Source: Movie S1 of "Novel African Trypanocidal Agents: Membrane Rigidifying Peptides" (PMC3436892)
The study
The authors expose African trypanosomes, the parasites that cause sleeping sickness and nagana, to small hydrophobic peptides derived from apolipoproteins and to altered versions of them. They test effects on survival, the plasma membrane and cell motility.

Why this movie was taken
It is the untreated comparison for the movies of peptide-treated cells. It shows live bloodstream-form Trypanosoma brucei brucei with no peptide added, by differential interference contrast (DIC) microscopy, in one panel. There is no fluorescent marker; light and dark shading comes from the DIC optics and is not a reporter. General methods for the videos: 63× magnification, HMI 9 medium with 10% fetal bovine serum, 37°C, 10 million cells/mL, 100-ms acquisition times. The file has 43 frames of 720 by 480 pixels. No clock or scale bar is visible in the supplied frames, and the interval between frames is not stated explicitly.

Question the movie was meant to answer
How does an untreated bloodstream-form trypanosome move, and how do its shape and position change over the recording?

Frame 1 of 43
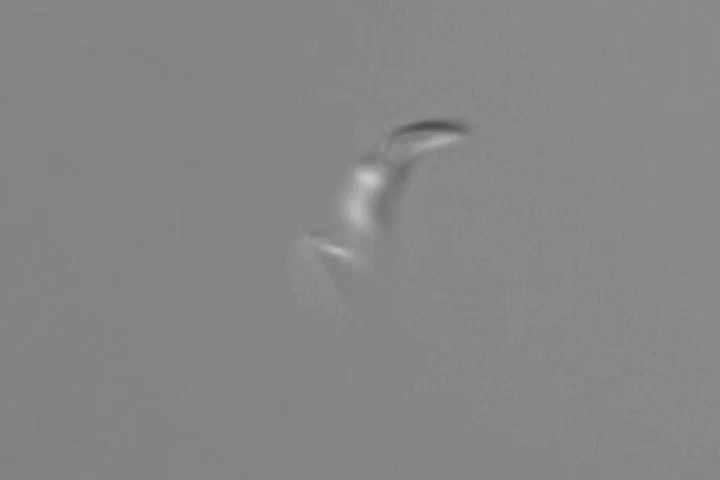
A single bloodstream-form trypanosome is caught strongly bent, in a pose that fits an actively beating cell, though one frame cannot prove movement. A corset of microtubules beneath its plasma membrane makes the slender body elastic but stiff. Its one flagellum emerges from a pocket near the posterior end and runs attached along the body to a free anterior tip. From other work, dynein-driven bends usually start at that tip and travel backward, so the attached flagellum twists the whole cell and pulls it forward, tip first. Base-to-tip beats can reverse or reorient it. Swimming also sweeps antibody bound to the variant surface glycoprotein coat toward the flagellar pocket for uptake, so motility serves immune evasion as well as travel.

Here the body curves in opposite directions along its length, with one end sharp and the middle thicker and softer, so the cell probably twists through the focal depth. The thin, faint bends at the opposite end are probably the anterior and flagellum, but polarity is not certain yet; beating during the 100-ms exposure could also blur them. With no peptide present, this cell sets the baseline of flexibility and beating against which peptide-treated cells, with possibly altered membranes, will be judged.

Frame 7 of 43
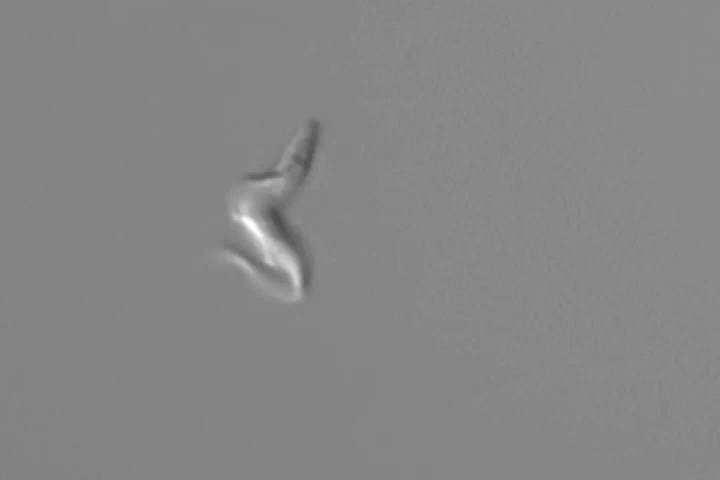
The trypanosome is actively swimming, and it advances with its thin end leading. By frame 7 the thick end lies roughly half a body length farther along, but about half of that comes in the single step from frame 1 to 2. Between the matching hooked poses of frames 1 and 3 the body moves more than three times as far as between those of frames 3 and 5, so the first step may include a shift of the sample. From frame 2 on, the advance is steadier, about a fortieth of a body length per frame. Because that motion also leads with the slender, whip-like end, that end is very probably the anterior, with the free flagellar tip.

The body alternates between a hooked pose (frames 3 and 5, and roughly frame 1) and a more open, elbowed pose (frames 2 and 4), then becomes a tighter zigzag by frame 7. Dynein-driven bending of the attached flagellum probably deforms the microtubule corset elastically, so each bend springs back and none persists. Thick and thin segments also go in and out of focus, which fits the body rotating about its long axis as it swims.

The alternation could be aliasing of a faster beat, so neither beat frequency nor wave direction can be read here. The anterior folds sharply while the posterior stays straighter, consistent with greater flexibility toward the thin end.

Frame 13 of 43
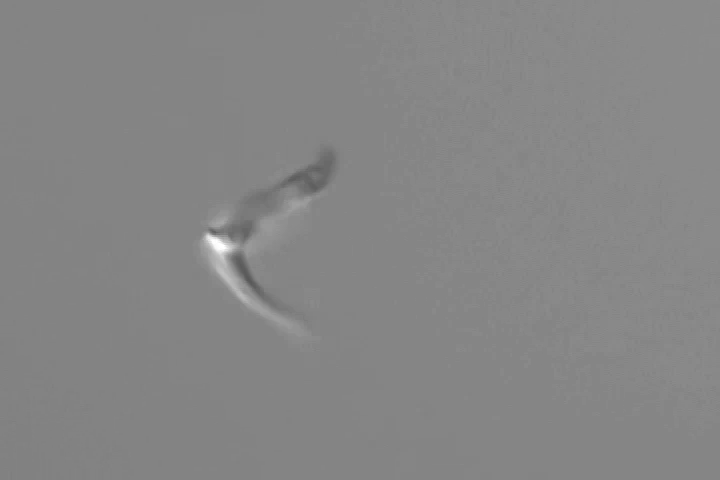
The trypanosome keeps beating hard but makes less headway. Its thick, presumed posterior end shifts only about a tenth of a body length, still toward the thin end, compared with nearly a quarter over frames 2 to 7. Meanwhile the slender anterior swings from side to side, and the main elbow switches sides in each frame from 10 to 13. The long axis has also turned by roughly 25 degrees since the opening frames, so some of the work goes into reorienting the cell. Such large strokes with little net travel suggest wriggling nearly in place, although nothing nearby shows whether the fluid is moving. In other work, only about a quarter of bloodstream forms swim persistently in this kind of thin culture medium; the rest often tumble, while most swim persistently in blood (PMC3499580).

Bending also reaches the posterior third, which kinks sharply in frames 9 and 12, so the earlier idea that this end stays straighter holds only in some poses. This fits bends transmitted along the attached flagellum, but the sampling is too coarse to show tip-to-base travel. After each fold the cell reopens without visible swelling, consistent with an elastic, intact microtubule corset.

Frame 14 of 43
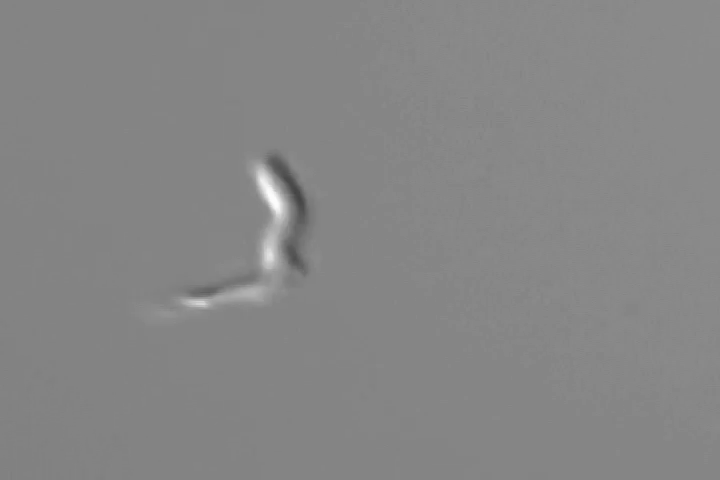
The trypanosome makes another large stroke with almost no net travel, so it is still wriggling nearly in place. Its bend reverses from one side to the other, as it did over frames 10 to 13. The tapering half sweeps through about three-fifths of a body length and the blunter end moves the same way by roughly a fifth, while the mid-body elbow swings the opposite way by about a third, so the centre of the whole cell hardly moves. That counter-swing is expected of a flexing body at this scale, where inertia is negligible and the forces on the swimmer must balance. The faint, thin extension on the sweeping end is probably the free flagellar tip, which supports calling that end anterior.

The blunter half, blurred before, is now sharp and gently S-curved. That fits the body rolling or tilting back into the focal plane, as expected if the attached flagellum winds partly around the cell and twists it while beating. The short dark ridge at the elbow may be flagellum or a body fold. A single step between frames cannot show which way the bend travelled, or how many beats occurred.

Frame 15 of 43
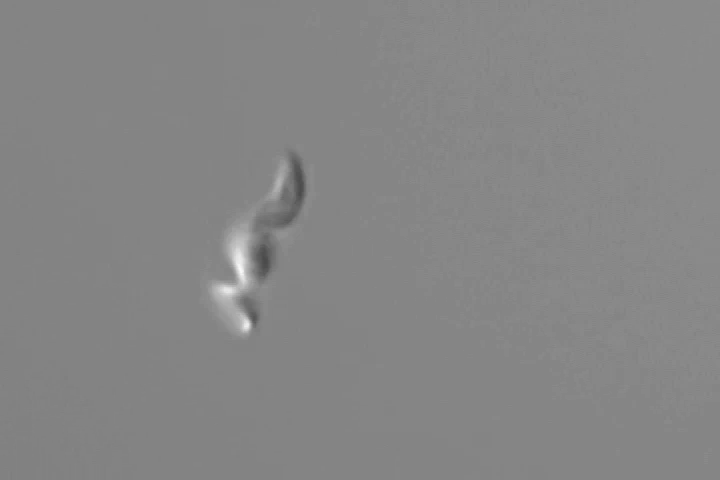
The trypanosome replaces its single wide elbow with several alternating bends while still making almost no headway. The presumed posterior moves only about a tenth of a body length and curls into a crescent, the middle bows the opposite way, and the presumed anterior swings back by roughly a third of a body length and folds sharply near its end. Several bends along one body fit more than one flagellar bend acting on the cell at once, or a helical twist seen in projection. The uneven shading suggests twisting through depth, but this one step cannot separate the two or show wave direction.

The presumed posterior now looks pointed and the thin anterior extension is no longer distinct, so end shape alone is a weaker polarity cue than I implied; the earlier travel direction is better evidence. The visible length along the folds is about a fifth shorter than in frame 14. Parts of the body probably tilt out of the focal plane or overlap in the folds, so this shortening is weak evidence for contraction.

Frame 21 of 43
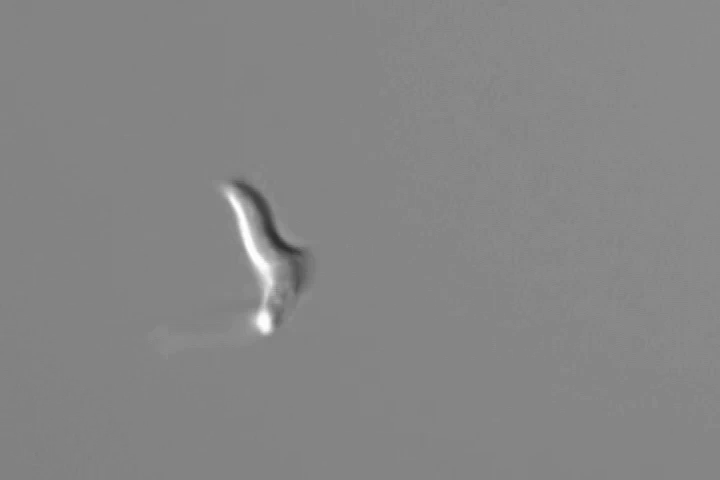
The trypanosome is beating in a repeating cycle while barely advancing across the field. Three poses recur in order: a sinuous body with a tightly bent anterior (frames 16 and 19), a wide elbow (17 and 20), then a straighter thick half with the thin end swept across the opposite way (18 and 21). This recurrence fits a regular flagellar beat, although each three-frame cycle could hide one beat or several, so the true frequency stays unknown.

The posterior rocks from side to side but creeps only about a tenth of a body length toward the thin end. A tiny particle at the field edge meanwhile drifts the other way by about a twentieth, so slow flow toward the posterior may be hiding part of the cell's swimming. The rocking is probably the thick body's counter-swing to the anterior stroke.

A thin, faint loop in frame 18 and long extensions in frames 20 and 21 are probably the flattened anterior and free flagellar tip, blurred by speed or depth. They restore the polarity cue I weakened at frame 15. The posterior recovers a smooth, slender outline, with no visible swelling.

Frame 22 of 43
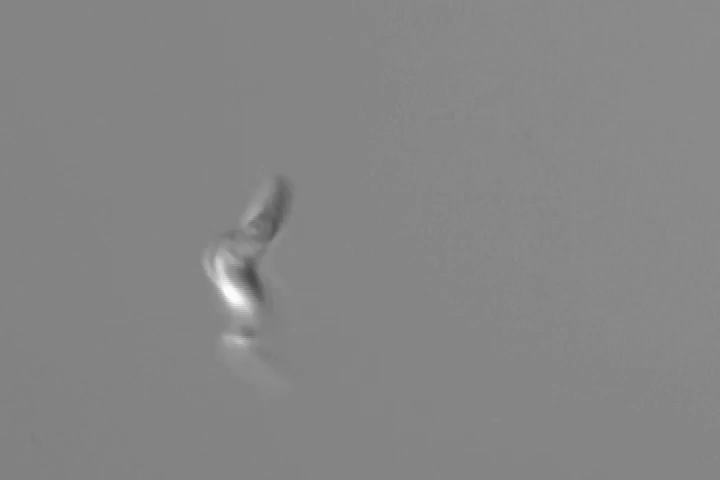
The trypanosome starts another stroke of its repeating beat, trading a long, smooth posterior half for several alternating bends. The main elbow flips to the other side. The faint anterior sweeps across by about half a body length, and the posterior end swings the opposite way by a little under a fifth, mostly sideways, so there is still almost no headway. Opposite swings of the two ends again fit a counter-rocking body. This pose broadly resembles the sinuous ones in frames 16 and 19, extending the three-frame cycle, though its anterior looks more open, so the repeat is not exact.

The posterior, crisp a frame ago, is now dim and soft while the middle is sharp, so the cell has probably rolled or tilted through depth as its attached flagellum twisted it. Doubled contours on the outer elbow could be flagellum along the body edge, a fold, or movement within the exposure. The small ring behind that elbow cannot be assigned to an organelle.

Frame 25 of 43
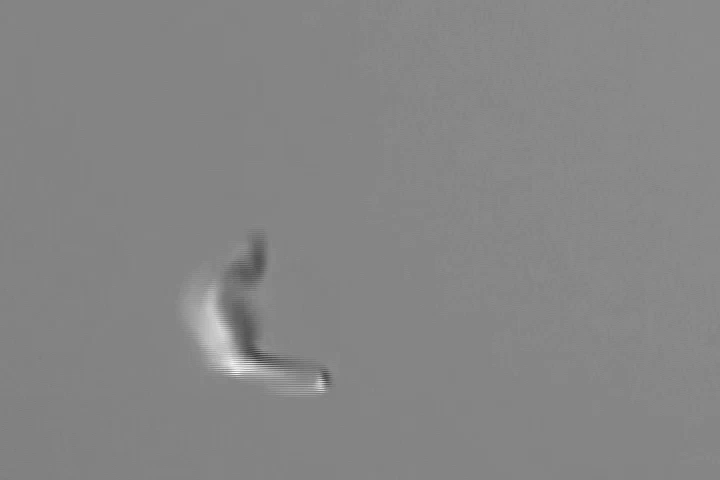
The trypanosome keeps beating, but its apparent advance at the end of this interval is probably not propulsion. Through frame 24 its posterior mainly rocks sideways. By frame 25 the posterior, the mid-body bend and the whole outline all lie about a fifth of a body length farther toward the presumed anterior. Within frames 24 and 25, however, the two interleaved halves of the image show the same pose displaced as a rigid unit, by about a fiftieth of a body length, in a video that otherwise shows little or no such offset. A beating cell moves by changing shape, so a movement of the sample or a brief rush of fluid is the likelier cause.

The anterior folds tightly in frame 23, reaches to one side in frame 24, then sweeps across by more than half a body length. That change of pose is genuine bending, though one step cannot show which way the bend travelled.

Frame 23, rather than 22, resembles the earlier tightly folded pose, and frame 25 the wide elbow, so the three-frame cycle I described is not strict; beat rhythm or sampling phase may be drifting. The leading end's bright, blunt tip is probably turning through depth, not swelling.

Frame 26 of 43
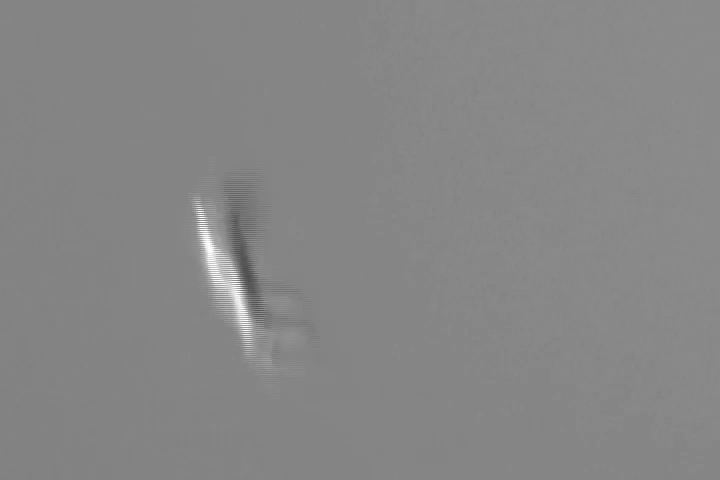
The trypanosome springs out of its wide elbow into an almost straight pose while the sample is probably still being displaced. The hooked posterior unfolds and the whole outline returns by about a fifth of a body length toward the presumed posterior. Within this one frame the body appears twice in the same pose, displaced rigidly by about a tenth of a body length. Such a jump without any change of shape points to sample movement or sudden flow, so neither the gain at frame 25 nor its loss here can be counted as swimming.

The anterior no longer extends as a solid arm. Faint looped contours beside the leading half probably show it folded to one side, out of focus or moving fast, much like the loop in frame 18. Elbow followed by straighter body also keeps the earlier order of poses, if not its strict timing.

So complete an opening suggests the microtubule corset recoils elastically as the flagellar bend shifts, though active bending could also straighten the cell. The broad, ragged posterior comes largely from the two displaced images overlapping, so it is not evidence of swelling.

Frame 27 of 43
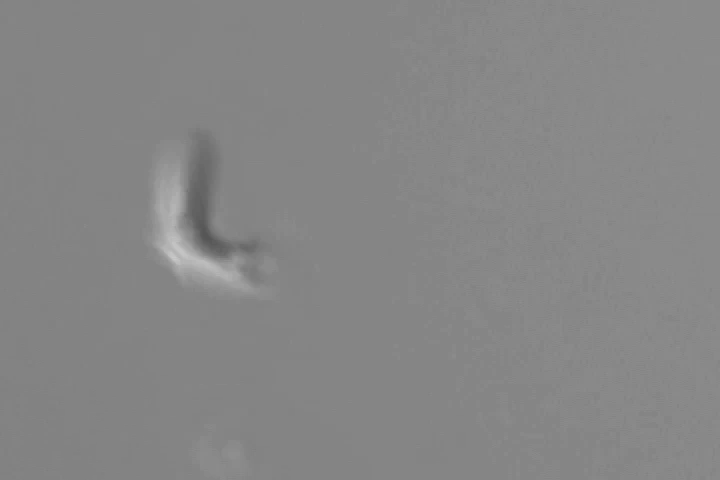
The trypanosome bends again from its nearly straight pose into a broad mid-body elbow, while the whole cell shifts by about a fifth of a body length toward its presumed posterior. This completes the displacement that carried the body rigidly within frame 26, so sample movement or a burst of flow is the likeliest cause and backward swimming need not be invoked. A faint out-of-focus object, absent a frame ago, has also entered at the edge of the field on the side the cell moved away from, as expected if the whole field shifted. A reversal driven by base-to-tip beating cannot be strictly excluded, but nothing here shows one.

The body is softer and looks broader all along its length, so the cell has probably moved in depth; this is not evidence of swelling. Short parallel ridges on the outer elbow may be the attached flagellum or a body fold. Small lobed contours at the leading end suggest the anterior is still tightly folded. An elbow directly after the straight pose, instead of a clearly sinuous body, further weakens the three-pose cycle.

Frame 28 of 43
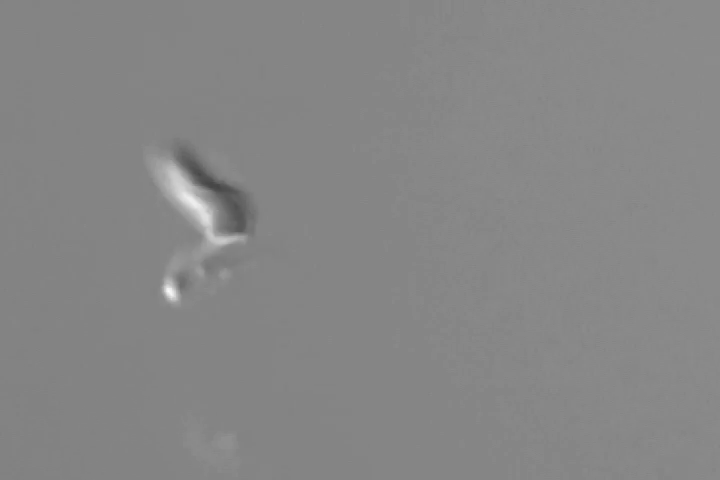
The trypanosome reverses its mid-body bend in one step, so it is still beating strongly after the shift in frame 27. Its elbow flips to the opposite side and the middle moves about a quarter of a body length, while both ends move the other way: the posterior by about a tenth, the slender anterior by roughly a third. That pattern fits the forces balancing along a flexing body rather than propulsion. The cell as a whole hardly moves, so the sudden displacement of frames 24 to 27 is over. The out-of-focus object still shifts by about a twentieth of a body length toward the cell, however, so some slow flow or drift may remain.

The thick half regains contrast, whereas the anterior narrows abruptly past the elbow and curls to a bright tip, probably because it twists steeply through depth. The bright ridge across the elbow could be the attached flagellum or a fold edge, and the faint patches beside the anterior may be a looped or fast-moving part of it. Neither is evidence of constriction or membrane damage.

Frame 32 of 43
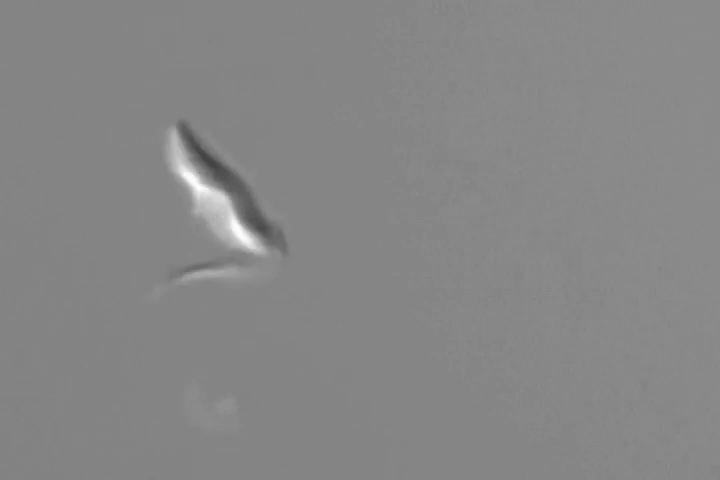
The trypanosome keeps cycling through large bends without clear headway across the field. Its body is sinuous in frame 29, its posterior half curls into a crescent in frame 30, an elbow forms in frame 31, and the thick half then straightens while the slender anterior folds back as a thin arm. That final pose recalls frames 18 and 21, so the poses recur without strict timing. Its long axis now lies about 60 degrees from its opening direction, the outcome of a gradual turn beneath the beat-to-beat rocking. In frame 31 the anterior doubles back at a sharp hairpin and ends in a faint extension, probably the free flagellar tip. Such tight folding there supports both the polarity call and a more flexible anterior.

The thin contours standing off the outer elbow in frame 31 are probably attached flagellum or its membrane edge. The pale flank bulge in frame 32 is probably the rolling body seen from another side; swelling is unlikely but not excluded by one frame.

The faint out-of-focus object keeps drifting toward the cell by about a thirtieth of a body length per frame, as the particle did earlier. The cell does not drift back with it, so it may be swimming weakly against slow flow, though the object may itself be moving.

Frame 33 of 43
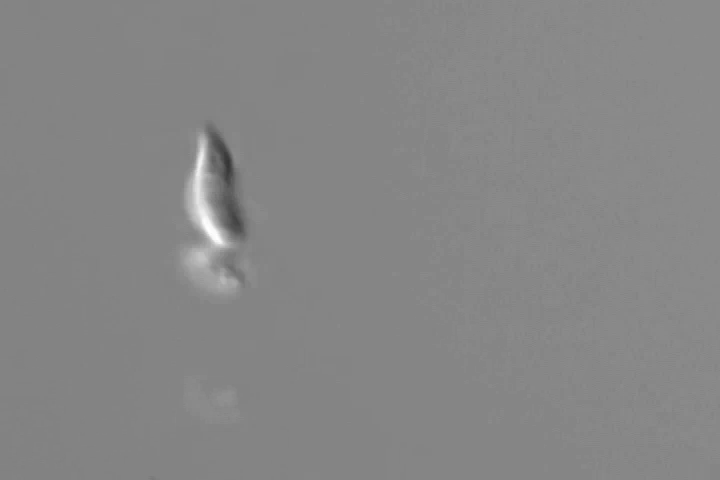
The trypanosome has pulled its outstretched anterior arm into a compact, blurred knot just ahead of the thick half, and it still makes no headway. As the arm folds, the thick half rocks: its forward end swings sideways by about a fifth of a body length, while the posterior tip moves about a tenth the opposite way and hardly at all forward. That again fits a body counter-rotating against the flagellar stroke. Tight folding after a swept-arm pose also keeps the earlier pose order, loosely timed as it is.

The knot is probably the slender anterior and flagellum curled steeply through depth, perhaps blurred by motion, so the apparent gap behind it is not a break or constriction. The thick half looks about a quarter shorter, more likely from tilting than contraction. Its flank bulge has smoothed into a gentle curve, which favours rolling over swelling in frame 32. The dark streak inside could be attached flagellum or a body fold. The out-of-focus object barely shifts, so drift explains little of this step.

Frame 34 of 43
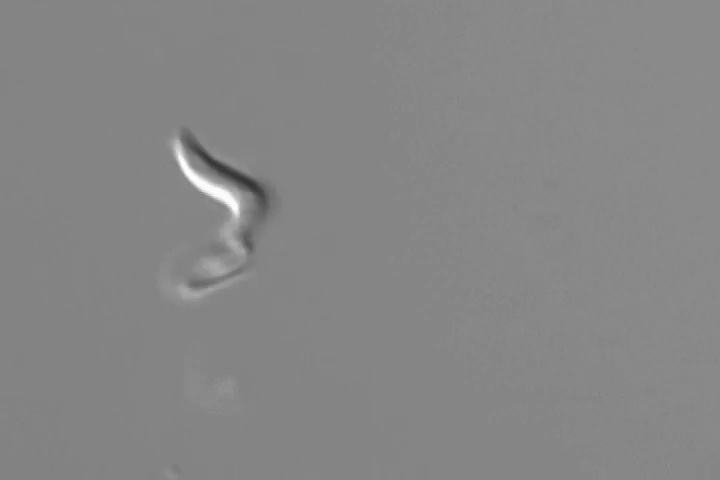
The trypanosome unfolds its compact anterior knot into a continuous chain of bends, so its flagellum is still driving large deformations without clear headway. The middle swings out into an elbow by more than a tenth of a body length, while the posterior tip and the slender anterior swing the opposite way. Ends and middle moving oppositely again fit balanced forces along a flexing body. An elbow after tight folding also keeps the loose pose order.

A narrow neck now visibly joins the thick half to the anterior, confirming that frame 33's gap was a depth effect. The thick half is slender, crisp and longer again, which strongly favours rolling or tilting over swelling or contraction. The faint loop at the leading end is probably the flattened anterior and flagellum doubling back through depth.

The out-of-focus object creeps closer and another appears at the field edge beyond it, which fits slow flow, though both could be moving themselves.

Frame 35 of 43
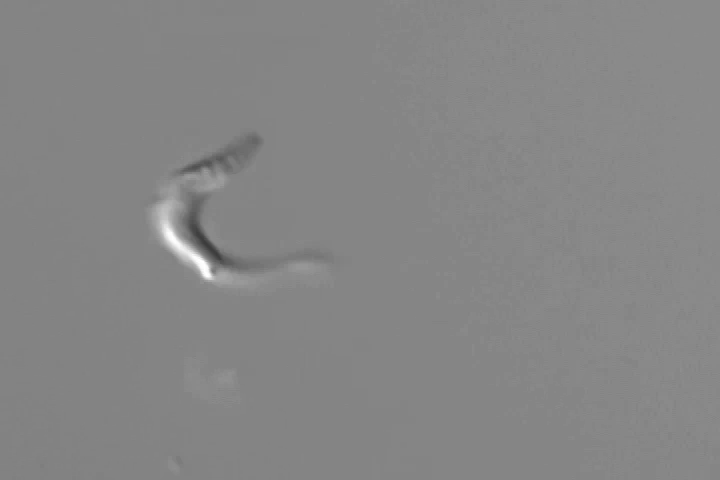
The trypanosome throws its whole body from one bend into the opposite one, a full-strength stroke that still brings no clear headway across the field. Its middle swings across by about a third of a body length, while the posterior swings the other way by about a quarter and the anterior by about half, leaving a wide C. The posterior moves almost entirely sideways, again as expected from balanced forces on a flexing body.

The anterior loop has opened into a long, slender arm, supporting both its flexibility and the polarity call. An elbow followed by a swept arm also keeps the loose pose order. The cell looks longer mainly because it has unfolded.

Oblique ridges on the blurred posterior may come from motion blur or image compression; one frame cannot separate these from real surface folds, so they are not evidence of membrane ruffling. Both out-of-focus objects creep the same way by a few hundredths of a body length, which favours slow flow toward the posterior. A cell that merely holds its place may therefore be swimming forward.

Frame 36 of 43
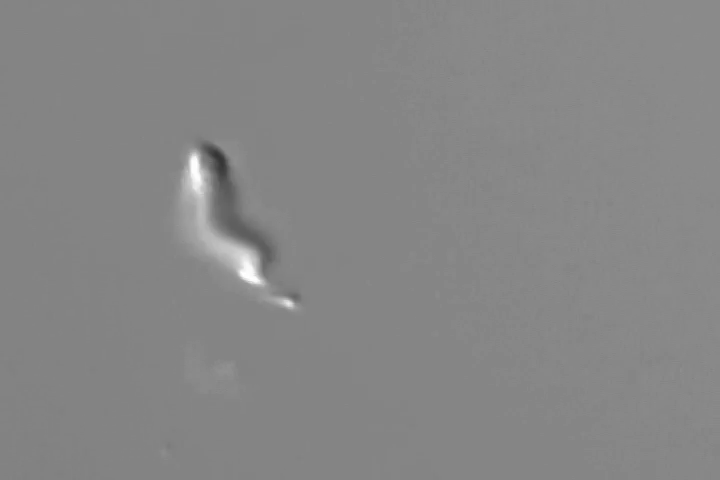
The trypanosome unbends its wide C into a shallow zigzag, completing another recovery stroke without clear headway. Its middle swings back by more than a tenth of a body length as both ends swing the opposite way by roughly a sixth, the posterior almost purely sideways. This again fits balanced forces along a flexing body.

The long anterior arm is replaced by a short, thin stub with a bright tip, and the visible cell is about a third shorter. The anterior has probably curled or tilted through depth, since frame 33 showed a similar shortening that reversed a frame later; contraction is unlikely. A folded anterior after a swept arm also extends the loose pose order.

The oblique ridges vanish as the posterior sharpens, favouring a passing imaging effect over lasting membrane ruffling. That end now looks blunt, probably because it is tilted, so it is not evidence of swelling. The out-of-focus objects still creep toward the cell, consistent with slow flow.

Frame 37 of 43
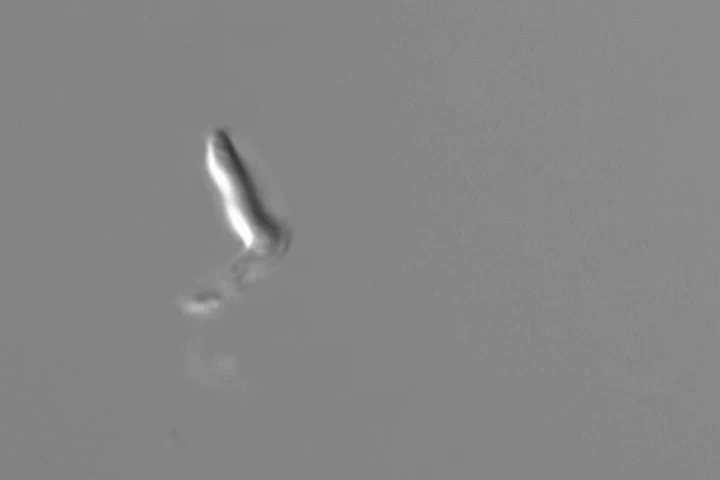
The trypanosome unfurls its curled anterior and whips it across the body by about two-fifths of a body length, while the thick half straightens into a rod. The mid-body swings the opposite way by roughly a sixth, again as expected of balanced forces along a flexing cell. A straight thick half with the thin end swept across recalls frames 18, 21 and 32, but here it directly follows a folded anterior, so the pose order is looser still.

The faint, interrupted anterior is probably twisted through depth or moving fast, not severed. Its reappearance supports curling or tilting, rather than contraction, as the cause of the shortening in frame 36. The posterior is slender and crisp again, favouring rotation over swelling. Thin contours outside the elbow may be attached flagellum or motion.

The posterior also slips backward by less than a tenth of a body length. Both out-of-focus objects move the same way by a similar amount, so slow flow could explain this without reverse swimming.

